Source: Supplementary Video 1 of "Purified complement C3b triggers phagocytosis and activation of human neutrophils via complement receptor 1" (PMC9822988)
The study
The authors couple purified complement C3b to bacteria, beads and glass without serum, expose human neutrophils to these targets, and compare the responses with those to antibody (IgG)-coated targets.

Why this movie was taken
It belongs to the single-live-cell/single-target assay. Two facing glass micropipettes (inner tip diameter about 2 to 3 µm) hold, by gentle suction, a C3b-coated polystyrene bead (left, nominal diameter 4.47 µm) and a non-adherent, initially passive neutrophil from a healthy donor (right), and the operator brings them into contact. The operator adjusts suction on the cell-holding pipette, aiming to keep the length of cell inside it constant. Transmitted-light, greyscale, no fluorescent marker; buffer with calcium, magnesium and human serum albumin, room temperature. The opening frame has a title banner, the microscope view, and below it a photograph of the pipette set-up. The movie may join several encounters with different cells; this is not certain. Frame interval not stated; scale bar 10 µm when shown.

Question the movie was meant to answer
How does a single neutrophil respond to contact with a C3b-coated bead, and how do the cell's shape and the bead's position change over time?

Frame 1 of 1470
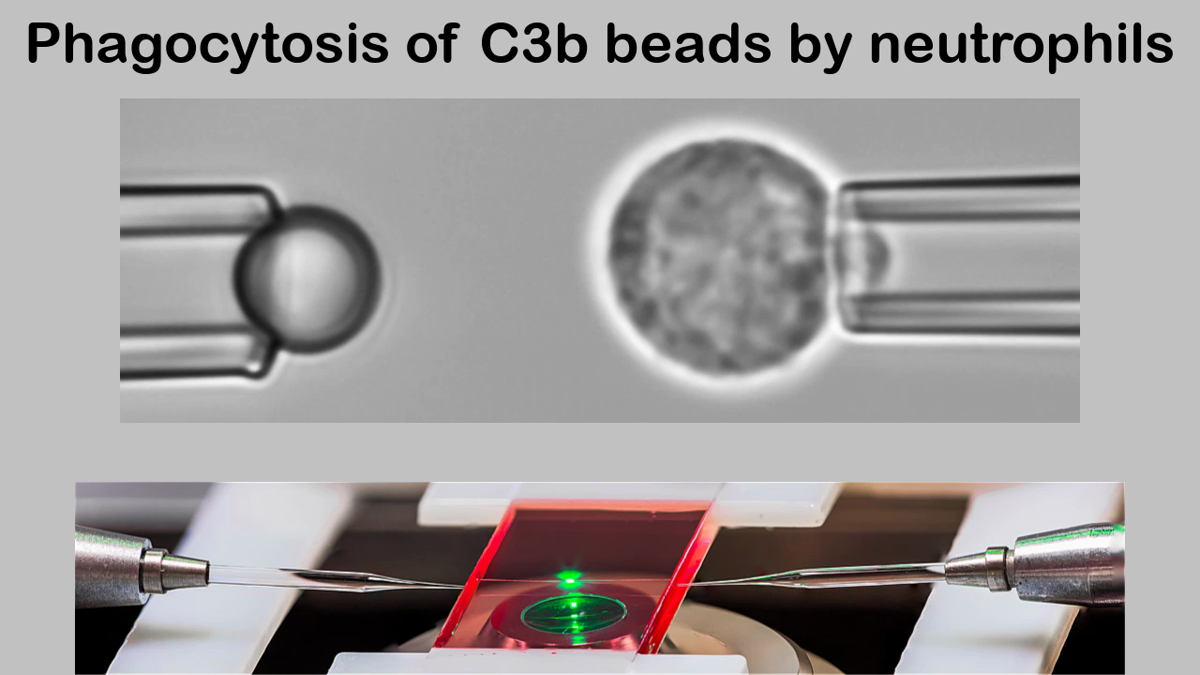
The system is one human neutrophil facing one target, a bead carrying purified complement C3b. In blood, complement deposits C3b on microbes, and neutrophils recognise it mainly through complement receptor 1 (CR1, CD35). The integrin CR3 prefers iC3b, the cleaved form, which should be scarce here because no serum supplied the protease factor I [PMC5342210]. In other work, engaged phagocytic receptors trigger local actin polymerisation, which pushes a cup of membrane around the target; in neutrophils the extra membrane probably comes mostly from unfolding surface wrinkles, which hold close to a second cell surface in reserve [PMC6471475]. Whether C3b alone can drive this is the open question, since CR1 has often been considered a tethering receptor that needs help to trigger uptake. Presenting the bead by pipette removes chance encounter and fixes where and when contact begins.

At present the neutrophil is passive and has not met its target: a gap wider than the bead separates them. Its body is nearly spherical, about 8 µm across judged against the bead, with no protrusion or polarity, as expected when cortical tension rounds a resting cell. The short, blunt projection inside its pipette is cell drawn in by suction, not a pseudopod. Its mottled interior probably reflects granules and the lobed nucleus. The title announces phagocytosis, but nothing here shows it yet.

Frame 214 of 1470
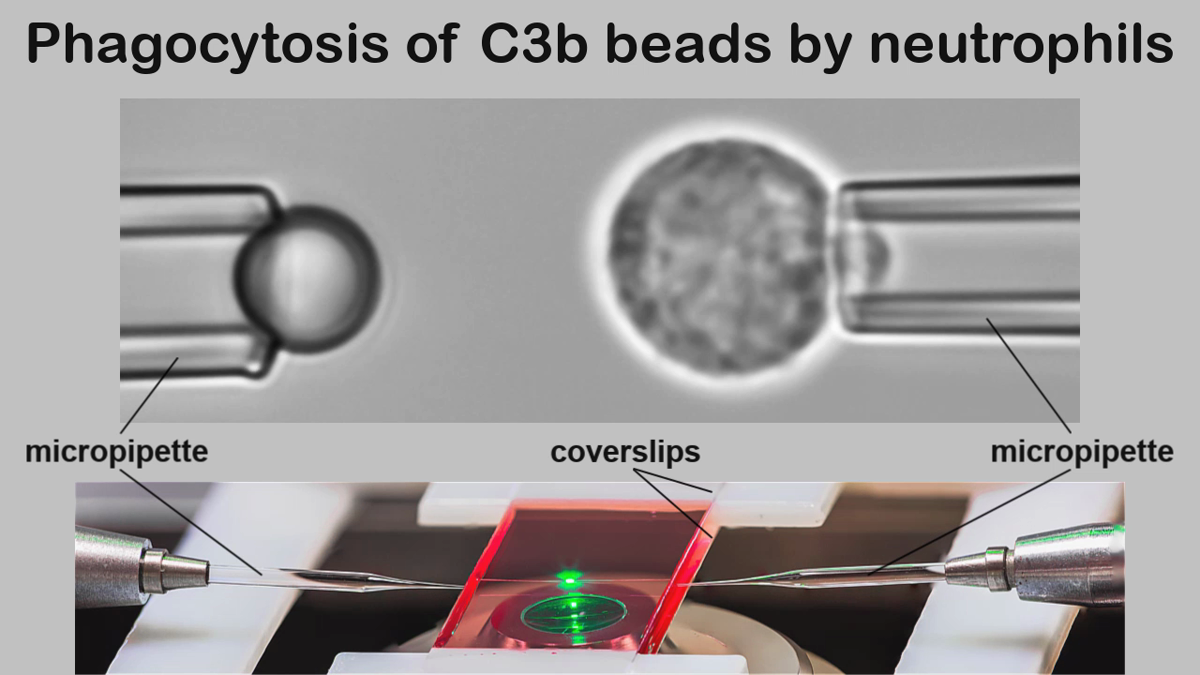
The neutrophil and the C3b bead have not met, and this interval carries no new biology. The cell's outline, the length drawn into its pipette and even the fine mottling of its cytoplasm are the same throughout. In a living neutrophil, granules jostle constantly, so such exact repetition almost certainly means a held still image behind the appearing labels. The lack of change therefore cannot be read as the neutrophil staying quiescent over time; the still supports only its rounded, unpolarised state at one moment before contact.

The labels do show that the two pipettes reach in between coverslips, so the cell is held in the gap by its pipette. That matters because neutrophils readily spread on glass in other work; a suspended cell keeps most of its surface free, and a later protrusion at the bead could be more safely tied to the target.

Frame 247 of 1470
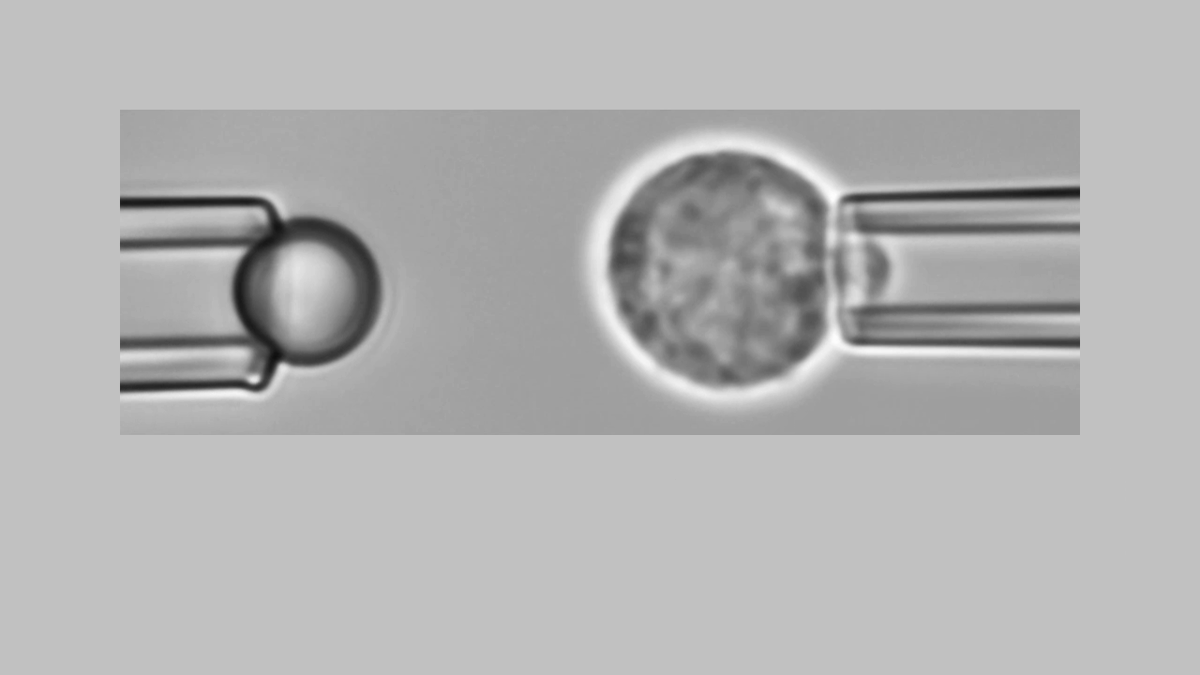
The neutrophil is still passive and has not touched the C3b bead, and this interval adds no new biology. The picture slides to a new position as the labels and photograph disappear, but the granule mottling, the round outline about 8 µm across and the short aspirated projection are the same as in the opening image. A living neutrophil would have shuffled its granules by now, so this is still the same held moment rather than a cell followed through time.

The smooth, round surface is what a resting neutrophil should show: cortical tension keeps the cell spherical, and no actin-driven protrusion or polarity is present. The gap to the bead is unchanged, so C3b on the bead cannot yet have engaged receptors on the cell. As a single moment, it gives a pre-contact shape but says nothing about how long the cell stays quiet.

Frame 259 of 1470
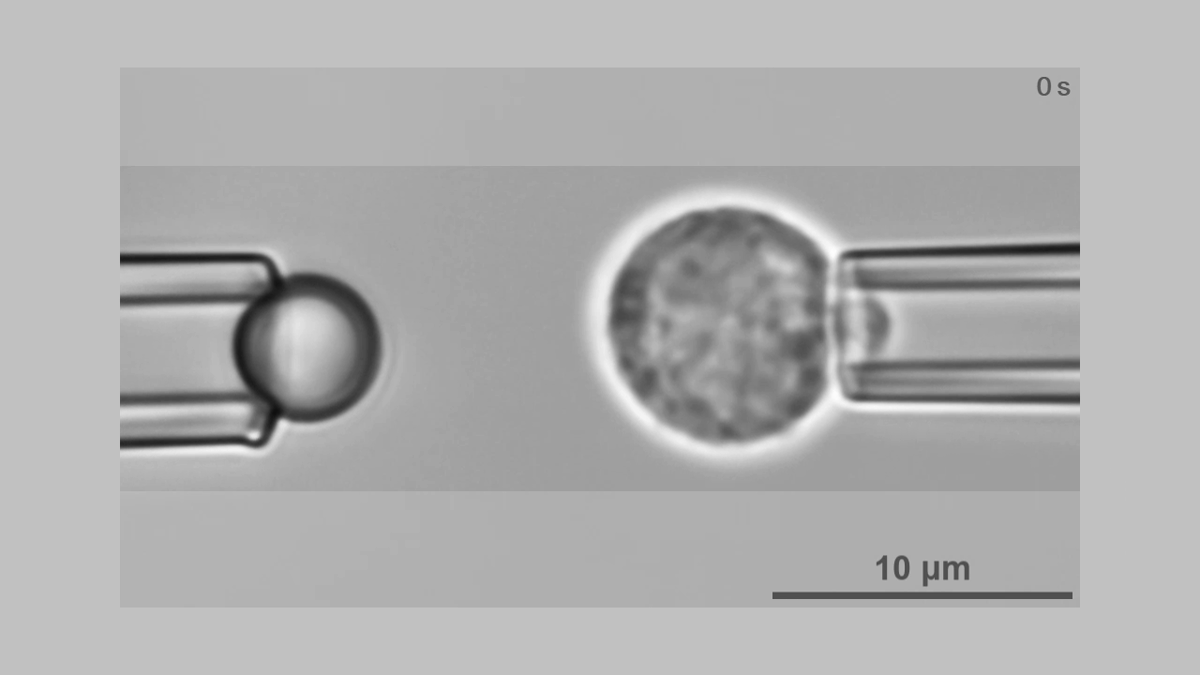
The neutrophil is still passive and separated from the C3b bead by about 7 to 8 µm, so none of its receptors can yet have bound C3b on the bead. Granules and nuclear lobes keep exactly the pattern they have had since the opening while the clock appears at 0 s, so this is the same held image, now labelled as time zero, rather than a living cell followed through time.

The scale bar confirms a body about 8 µm across, with less than 2 µm drawn into the pipette. Its smooth, round outline remains the pre-contact reference: later membrane advance on the bead side, or a change in the aspirated length, can be measured against it.

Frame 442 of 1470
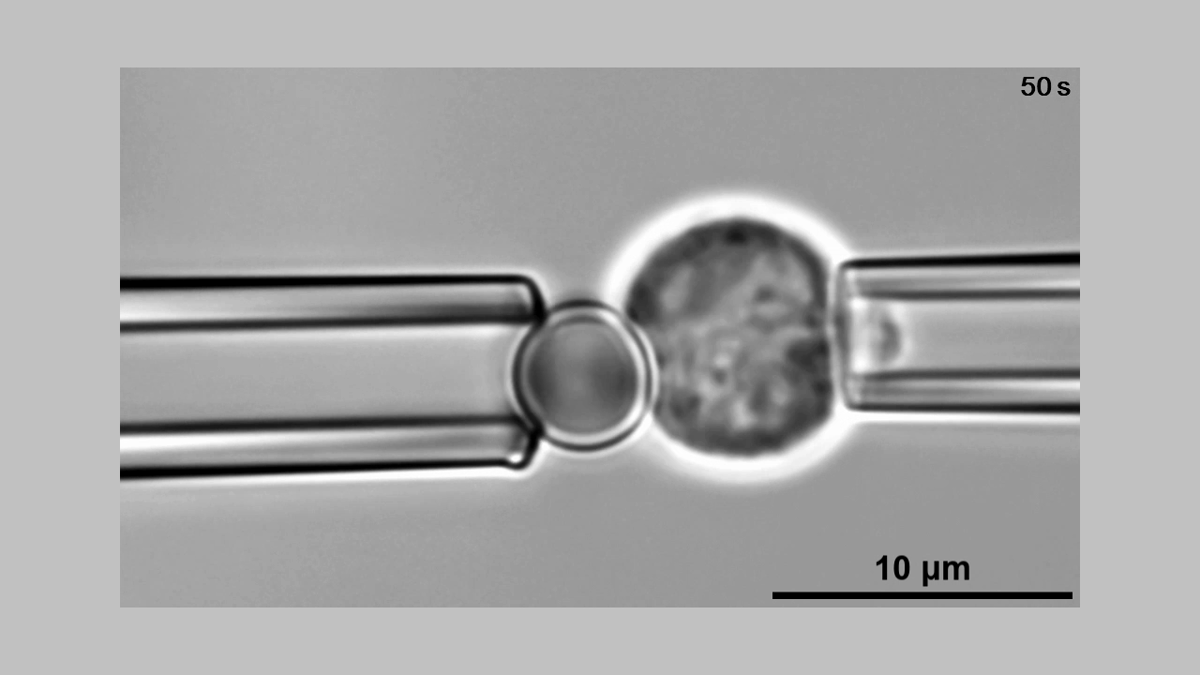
The neutrophil stays quiescent until the operator presses the C3b bead against it, and it has not visibly begun to engulf it. Once live recording starts, granules rearrange inside the cell, yet through 32 s the body stays round with no protrusion toward the distant bead, which gives a short true baseline. The bead is then moved across: a gap of nearly 2 µm remains at 38 s, and bead and cell overlap by 44 s. CR1 can now bind C3b across a small patch, although contact alone does not show that adhesion or signalling has started.

At 50 s the pipette still holds the bead against the cell, whose surface is slightly flattened or indented there while the rest of its outline remains round and smooth. No membrane lip climbs the bead's sides, so this shape most simply reflects a soft cell yielding to a rigid bead rather than an actin-driven cup. The aspirated projection is only slightly longer than before, about 2 µm. The cytoplasm looks coarser, perhaps because granules and nuclear lobes have moved, but the focus also changed, so this is not evidence of activation.

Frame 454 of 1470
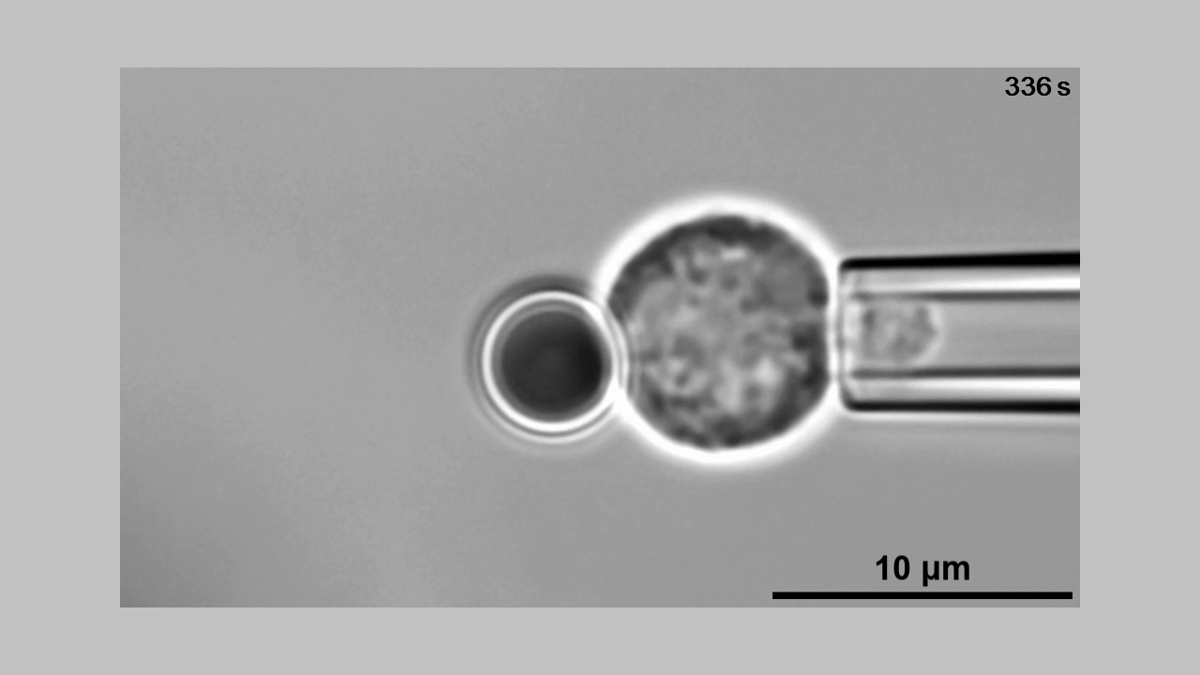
The neutrophil now holds the C3b bead by itself: the bead pipette is gone by 56 s and the bead stays on the same side of the cell. This is the first evidence of adhesion rather than mere contact, probably C3b-CR1 bonds, though the movie cannot identify the receptor or exclude nonspecific sticking. When the pipette lets go, the bead springs back about 0.5 µm and the dent in the cell relaxes, which confirms that the indentation was elastic pressing and not a cup. The clock skips from 62 to 330 s, so what happened between is unseen, but at 330 s the cell is still round with no cup. Binding has thus outlasted several minutes without visible uptake.

Between 330 and 336 s bead and cell swing sideways together, the bead by about 1.2 µm and the body by about 0.7 µm, while the distance between their centres stays at 5.8 µm. The cell is therefore not pushing the bead away; the pair pivots at the pipette. The aspirated length grows from about 2 to 3 µm over this interval, and altered suction or a softer cortex could each do that. The bead's reversed contrast reflects focal position, not engulfment; no lip surrounds it.

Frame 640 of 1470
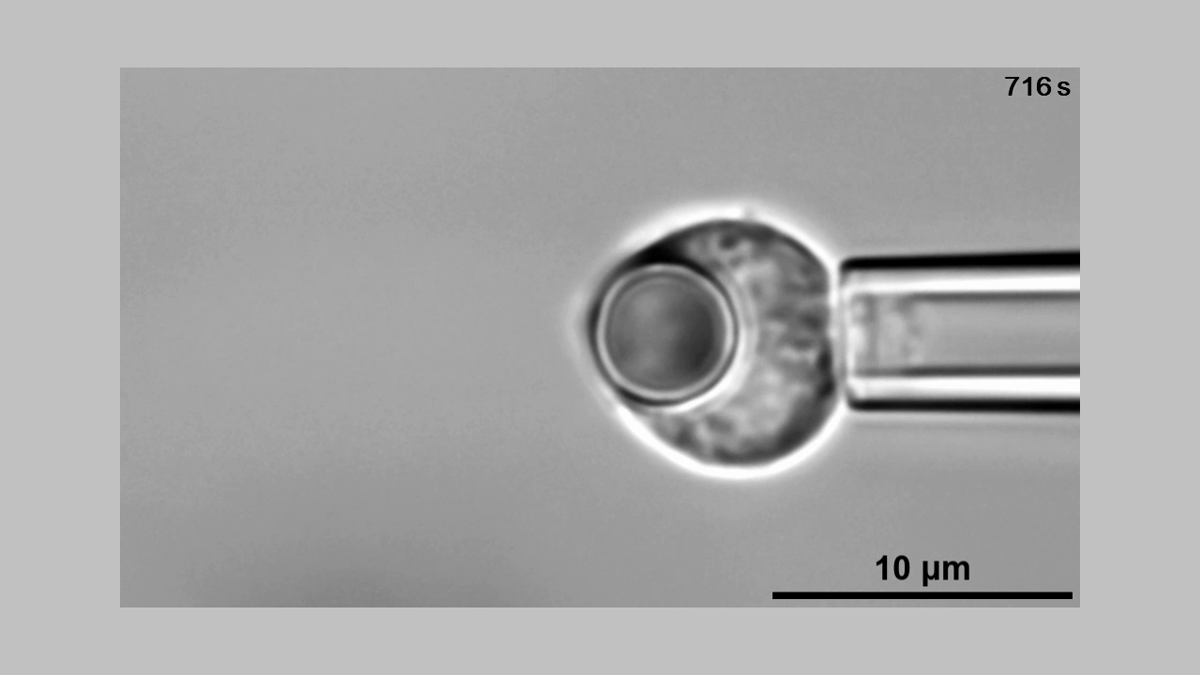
The neutrophil has engulfed the C3b bead: after a long quiet attachment it switches abruptly to phagocytosis. It stays essentially round with the bead outside through 462 s, over 400 s after contact. By 474 s thin lips flank the bead, they lengthen over the next half minute, and by 530 to 550 s cell membrane surrounds it and it appears enclosed. The lag probably reflects slow build-up of receptor signalling to a threshold, then actin polymerisation drives the cup forward.

The bead moves inward about 3 µm between 462 and 590 s, at roughly 25 nm/s after 492 s, and swings about 2 µm sideways as the cup closes. It then creeps about 0.7 µm further and slips back slightly. In antibody-bead uptake by neutrophils, targets move at up to about 33 nm/s, and cortical tension acting on an adherent target, rather than a motor pulling on it, seems the main driver [PMC3029235]; the similar speed and the later rounding fit that here. A pointed tip on the far side, perhaps where the cup's lips met, blunts while the ruffled, elongated body rounds up. The dark, granule-free wedge beside the bead may be actin-rich cytoplasm. Covering the bead needs roughly 60 µm² of membrane, likely from unfolding surface wrinkles.

The aspirated part rises and falls between about 2 and 3 µm, but it shortens during the fastest inward travel, so suction does not explain uptake. Complete sealing of the phagosome cannot be confirmed here.

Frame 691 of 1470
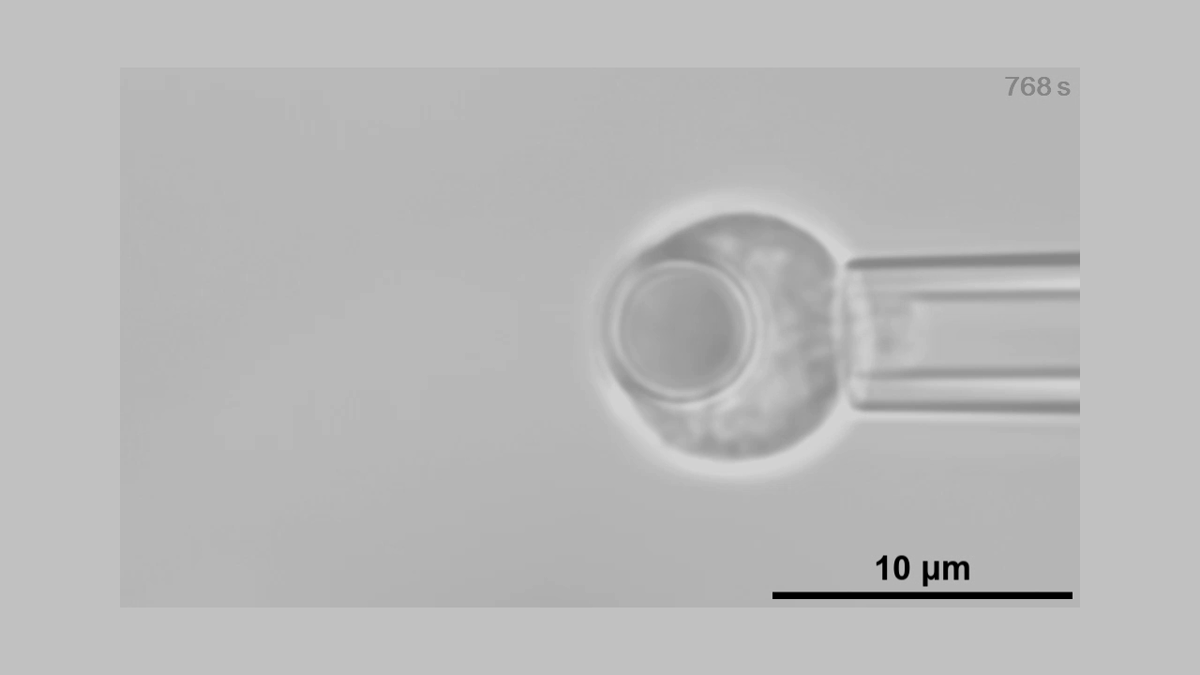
The neutrophil is finishing its recovery after engulfment: the bead settles slightly deeper as the cell body rounds up. Between 716 and 764 s the bead moves about 0.5 µm inward and the pointed cap over it recedes by a similar amount, so the body shortens toward the pipette while its width stays near 8 µm. This fits the protrusive actin of the cup relaxing, while cortical tension pulls the stretched surface back toward a sphere and carries the bead with it. A focus shift near 764 s makes the exact distance uncertain. The aspirated length stays close to 3 µm, which argues against suction as the cause.

The bead remains off-centre beneath the front surface, and the dark, granule-poor wedge persists beside it, so cytoplasmic reorganisation is incomplete. No second protrusion appears. The clock stops at 768 s and the image fades, ending this recording; the fading contrast is not a cell response, and later phagosome maturation is not shown.

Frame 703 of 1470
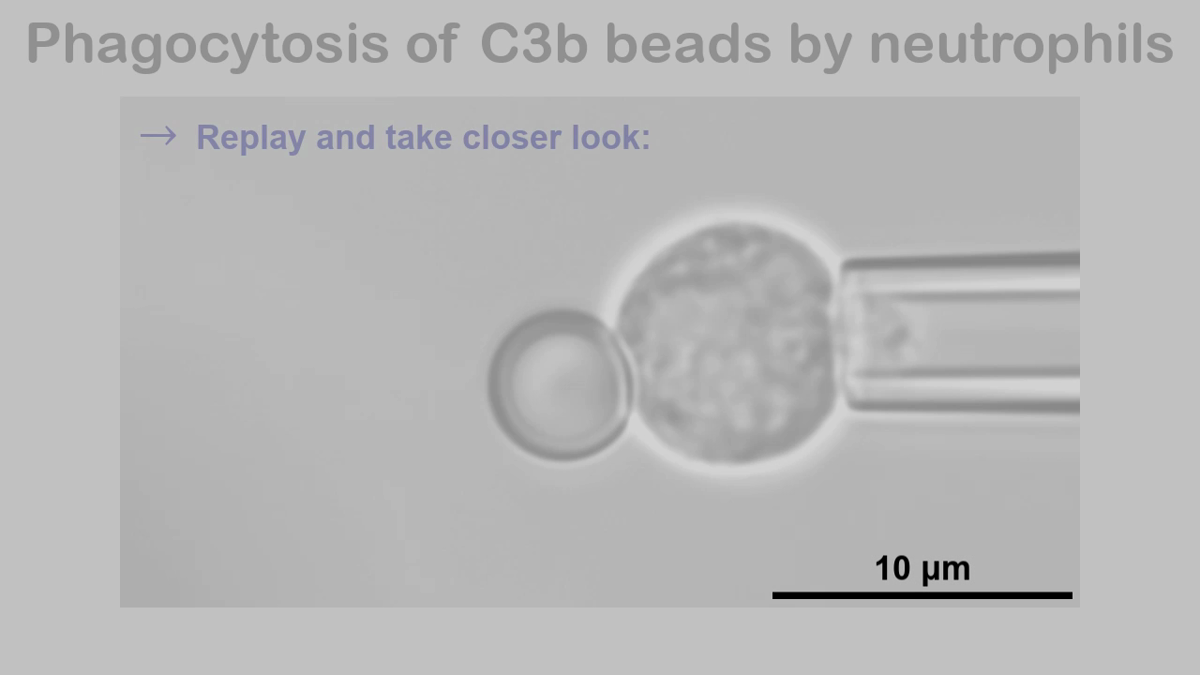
The neutrophil has not released its bead: the movie returns to the same encounter before uptake, as the replay caption states, so this is neither expulsion nor a second response. The cell is again round, about 8 µm across, with C3b bonds probably holding the bead at a small contact patch and no membrane lip around it.

Side by side, the two states show the net result of phagocytosis. The bead ends about 4.5 µm away, mostly inward but also nearly 2 µm toward the pipette axis, which could reflect a lopsided cup or cell rotation. The aspirated projection is similar in both, so the cell was not simply sucked back over the bead. Its cytoplasm is evenly granular here, and no dark wedge is seen at the contact. That supports the wedge having formed during the response, probably as actin excluded granules, though focus differs.

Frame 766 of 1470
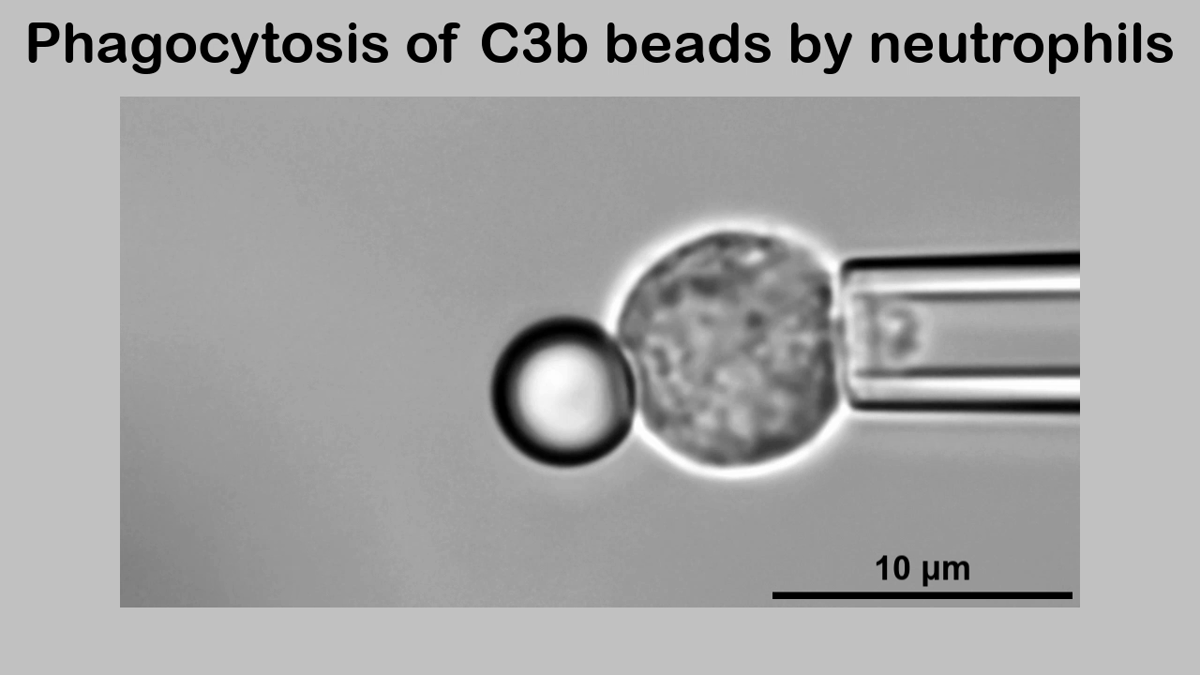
The neutrophil is still only holding the C3b bead, and uptake has not restarted in the replay. The first part of this interval is a held image, shown by the unchanged cytoplasm, so it says nothing about how long the cell stays quiet. Once the replay runs, it shows moments absent from the first pass until it reaches the view recorded at 330 s; it therefore probably fills in about the last 20 s of the skipped period, and shows the cell simply tethering then. Granules and perhaps nuclear lobes take up a new pattern while the body stays round, about 8 µm across. Some of that change is focal, since the bead's contrast reverses at the same time.

Bead and body rock sideways together by about 0.5 µm and the bead ends only about 0.2 µm from where it began, with no measurable inward shift, so no pulling force is evident. No membrane lip climbs it, and the aspirated length stays near 3 µm. This fits receptor bonds tethering the bead without a visible actin-driven cup, although signalling could be building unseen.

The evenly granular cytoplasm I described earlier was partly due to the faded image: at full contrast it has darker patches near the rim, but still no distinct wedge at the contact.

